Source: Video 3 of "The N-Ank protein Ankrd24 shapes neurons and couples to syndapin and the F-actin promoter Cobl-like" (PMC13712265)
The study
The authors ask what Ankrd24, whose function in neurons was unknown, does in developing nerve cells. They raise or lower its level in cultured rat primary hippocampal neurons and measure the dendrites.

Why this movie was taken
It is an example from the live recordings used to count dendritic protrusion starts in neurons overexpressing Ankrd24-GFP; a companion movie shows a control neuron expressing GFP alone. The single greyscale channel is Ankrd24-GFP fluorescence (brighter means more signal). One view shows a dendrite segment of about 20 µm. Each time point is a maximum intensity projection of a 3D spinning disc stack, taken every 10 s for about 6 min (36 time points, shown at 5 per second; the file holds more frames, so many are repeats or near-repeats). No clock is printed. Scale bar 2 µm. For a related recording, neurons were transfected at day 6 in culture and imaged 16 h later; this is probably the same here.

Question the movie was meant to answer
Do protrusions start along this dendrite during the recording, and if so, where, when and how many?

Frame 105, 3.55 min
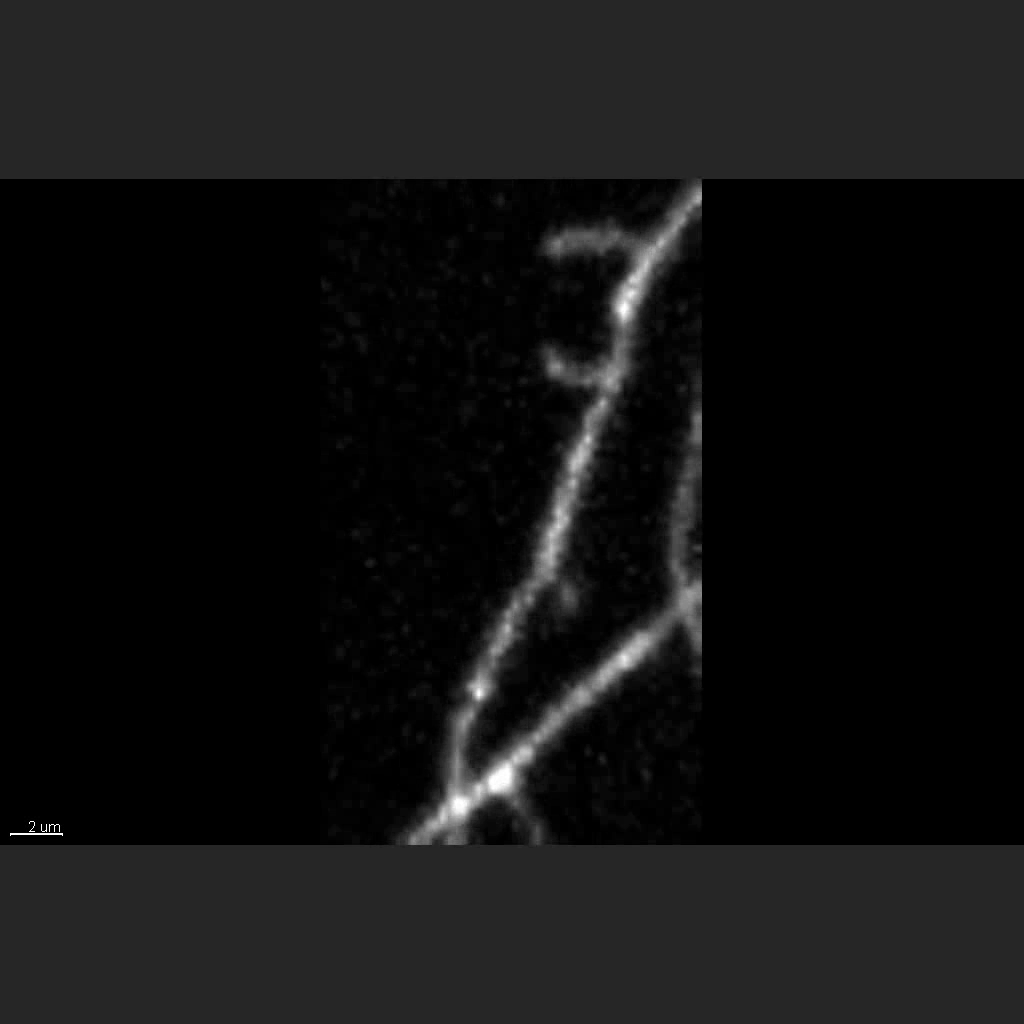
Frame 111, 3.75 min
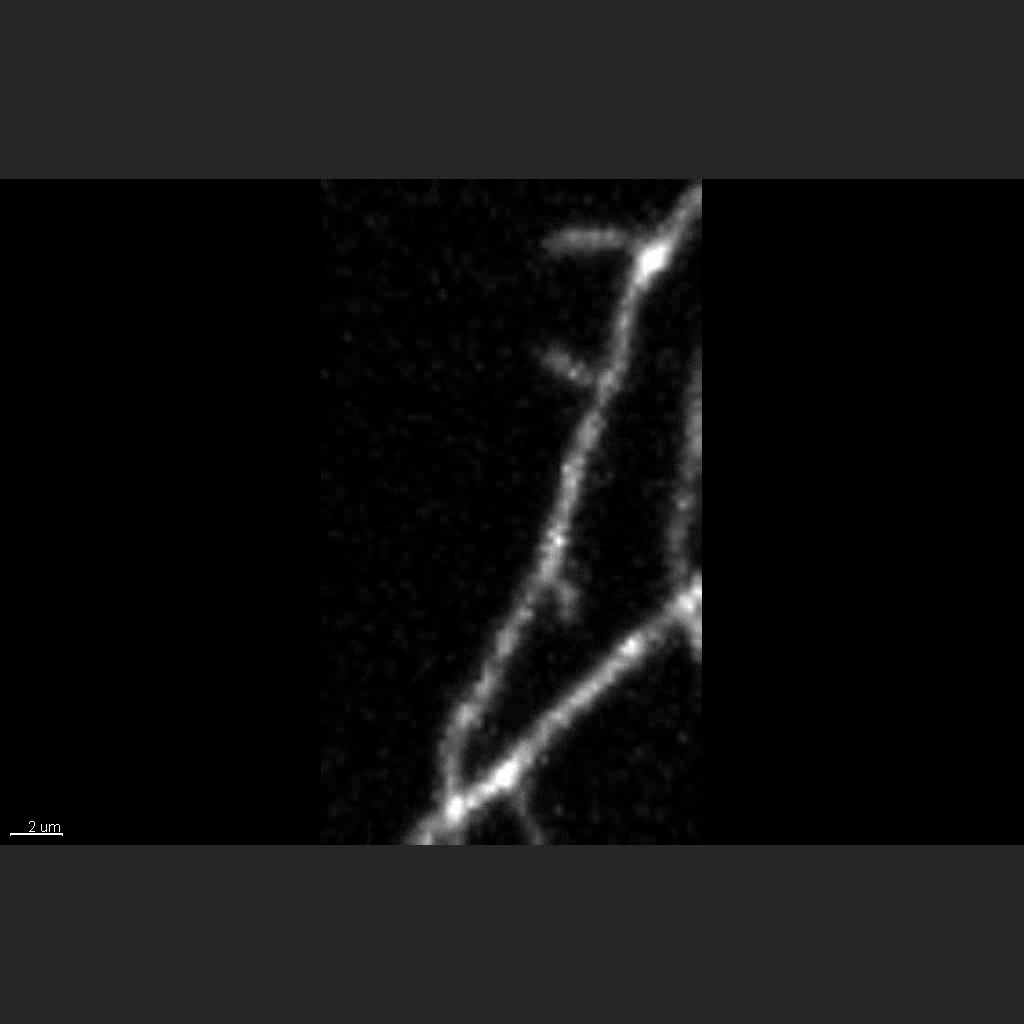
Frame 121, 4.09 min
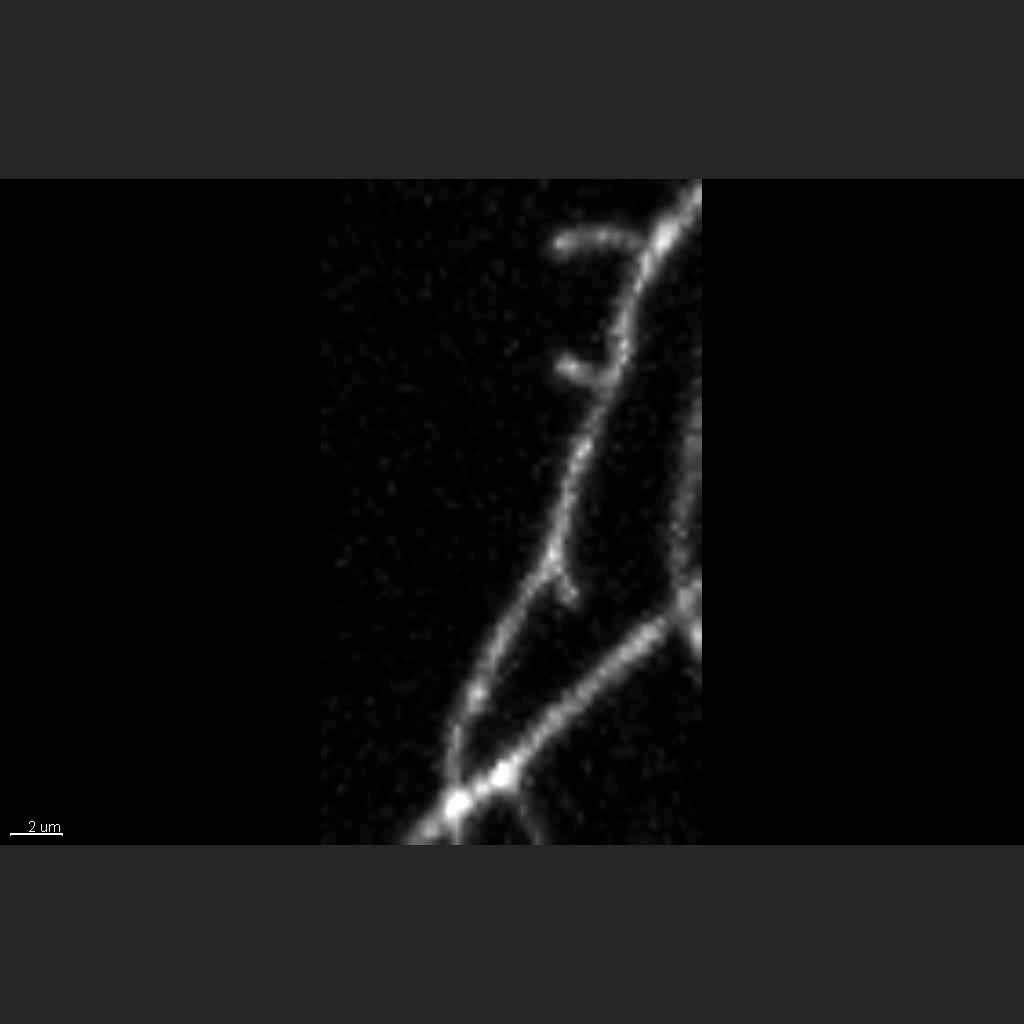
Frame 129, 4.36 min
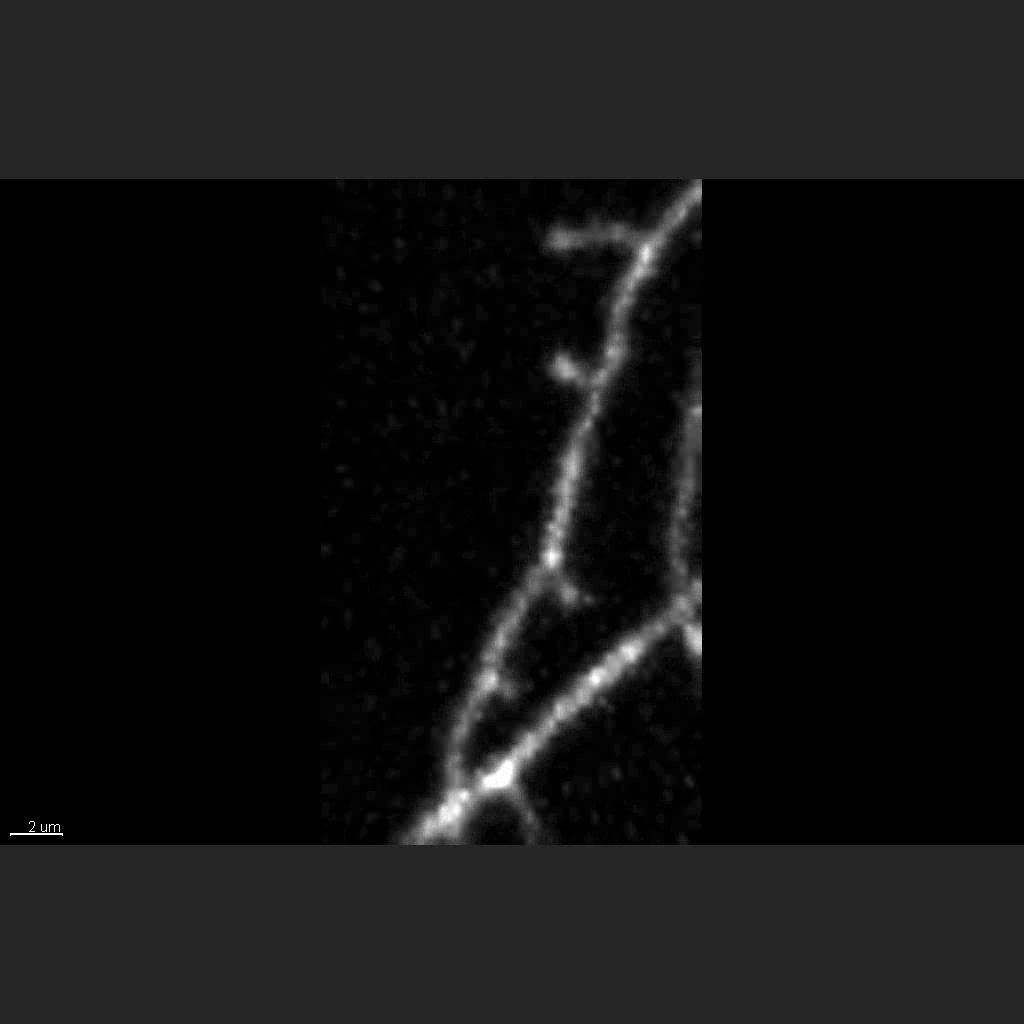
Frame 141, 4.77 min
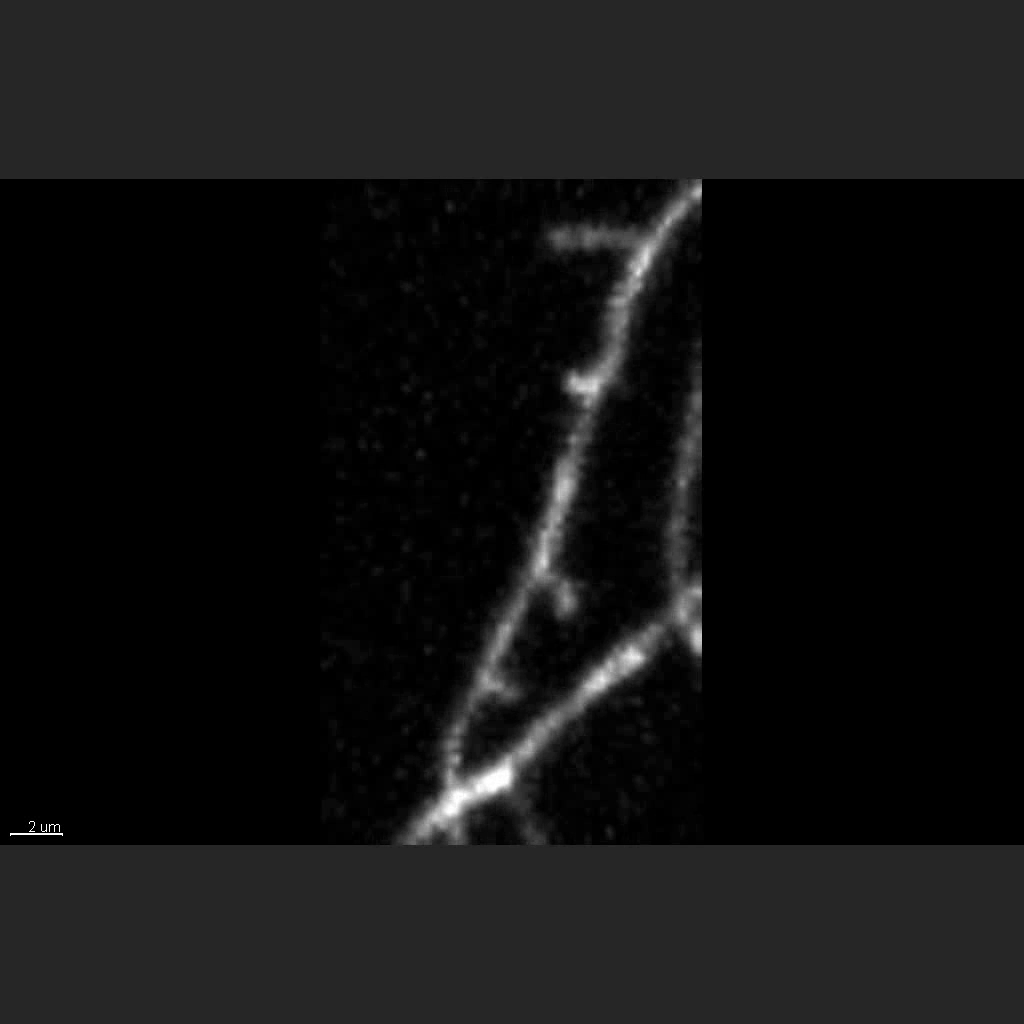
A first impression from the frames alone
A creeping Ankrd24-rich bead stops where the third protrusion then emerges. Seen: a compact bead moves outward from the old second site (3.75, 3.92, 4.09 min). It halts about 3.3 µm from the junction, and a nub projects there from about 4.23 min (clear at 4.26-4.60 min). The base dims as the nub persists. Established: Cobl-like and syndapin I gather at dendritic initiation sites before outgrowth, and mitochondria are positioned at branch-start sites. Inference: the initiation site may be set by where a mobile body parks, rather than by recruitment from the cytosol. A mitochondrion or a local swelling would look the same. This is one event, and most other beads gave no protrusion.

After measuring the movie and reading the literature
A moving Ankrd24 patch meets one new protrusion
In one rat nerve cell, one bright Ankrd24 patch slid about 2 µm along a dendrite and a new side shoot appeared at its position as it arrived; this happened at one of three shoots, resembles the moving "actin blobs" known from fly dendrites, and may be chance.

First, what is missing. The claim that a parked bead sets the start site needs many starts, an actin channel, a volume marker and a perturbation; none is available. The one test possible here, distance from start to nearest bead in three starts, is mostly negative: p = 0.41-0.68 in 18 of 20 threshold settings, 0.006-0.012 in the two loosest. A travelling bead is seen at 1 of 3 starts, in 1 neuron.

What is seen. An Ankrd24-GFP-bright bead moves along the thin dendrite from 2.5 to about 4.6 µm from the junction at 0.22 µm per image (r = 0.98). A nub appears at 4.59 µm at frame 125, with no flank signal one image earlier. The bead arrives at frame 123, so arrival and sprouting are not separable, and no waiting period is shown. The base dims from an excess of 0.55 to 0.33 and later recovers to 0.47. A bead remains when the nub shortens.

Where it came from is less sure. The second protrusion collapses into a patch near 3.1 µm that drifts to 2.5 µm. At frame 105, however, the only peak is at 4.28 µm, before it is found again at 2.46 µm. The remnant and the bead may be one body or two.

What speaks against a rule. Start 1 has no nearby bead in most settings; start 2 has a weak patch, threshold-dependent, not clearly travelling. Of 12 pauses in 10 linked tracks, 1 coincides with a new start and none clearly precedes one. For start 3 alone, p runs from 0.01 to 0.26 with the setting.

The GFP control is steadier along its shaft, but it is one different-looking dendrite and cannot separate enrichment from swelling.

Clock. The file holds 89 independent images, not 36. The two starts in the legend are those in the first 36 images; the third is at image 63. I infer that the third lies outside the authors' count, and that the bead moves at 1.3 µm/min.

Known work. Actin blobs in Drosophila dendrites move at 1.4 µm/min, can leave retracting dendrites, stall and give branches. The source reports Ankrd24 appearing before emergence and with F-actin; travel is not in the passages read, and Fig. 4L and Fig. 10B,C could not be viewed. Source data F4 and F10 are blots. What remains new is one Ankrd24-marked moving bead meeting one start in a rat neuron, cause and mechanism untested.

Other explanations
Shares are my judgement and add to 100 with the best explanation.

Chance meeting of a wandering bead and a start (25%). For: 1 of 12 pauses with a new start; mostly negative combined test. Against: close in place (0.04 µm in the single preceding image) and in time (one or two images).

Local swelling or membrane fold, with no Ankrd24 enrichment (15%). For: no volume marker; bead width is 0.68-0.77 µm and not diagnostic. Against: the GFP control shaft is far steadier (time-varying SD 0.055 against 0.19), but that dendrite looks different, so this is weak.

A short stub pointing along z that slides and then swings sideways (10%). For: the nub appears at near full flank signal in one image as the base dims. Against: the base recovers to 0.47 late. A projection cannot exclude it.

Mitochondrion or other organelle (5%). For: mitochondria sit at the centre of branch induction sites from 60 s before (probability 0.77 at t = 0). Against: Ankrd24-GFP follows a plasma membrane marker in non-neuronal cells. The authors say light microscopy cannot firmly separate cytosol from plasma membrane in dendrites.

Imaging artefact of the whole event (under 1%, inside the shares above): repeats, saturation and drift are checked and do not explain it.

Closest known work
Nearest, opened: PMC6168249. Same: a patch moving both ways in the shaft at 1.4 µm/min, stalling where a branch buds; its Fig. 2B has a blob leaving a retracting dendrite before a new dendrite emerges. 24% of prelocalised blobs give a branch, 83% of new branches have one. Differs: F-actin markers, Drosophila neurons in vivo, many events, mean stall 1 min 54 s (under 20 s to over 7 min). Left as new: one Ankrd24-GFP bead in one cultured rat neuron, actin content unknown.

PMC4559358 (opened): Cobl enriched 30 s before protrusion; re-initiation from the same site; no travel in the passages read.
PMC11893792 (opened): mitochondria centred at induction sites from 60 s before.
PMC13712265 (opened): the source, as above.
Not opened, abstracts only: PMC8282341, PMC4381785, PMC12516318, PMC4805541.

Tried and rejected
My own earlier statement that start 2 had no bead within 4.6 µm depended on the threshold and is withdrawn: at most looser settings a weak patch lies within 0.25 µm. My earlier statement that frame 105 was merely hard to localise is also replaced: the peak there is at 4.28 µm.

Brightness percentile along the shaft in the one, three and six images before a start: start 1: 44, 21, 13; start 2: 78, 77, 66; start 3: 96, 88, 80. Rejected as causes of the bead: repeated frames, whole-dendrite slide (the stubby protrusion holds position), saturation (0.04% of core pixels).

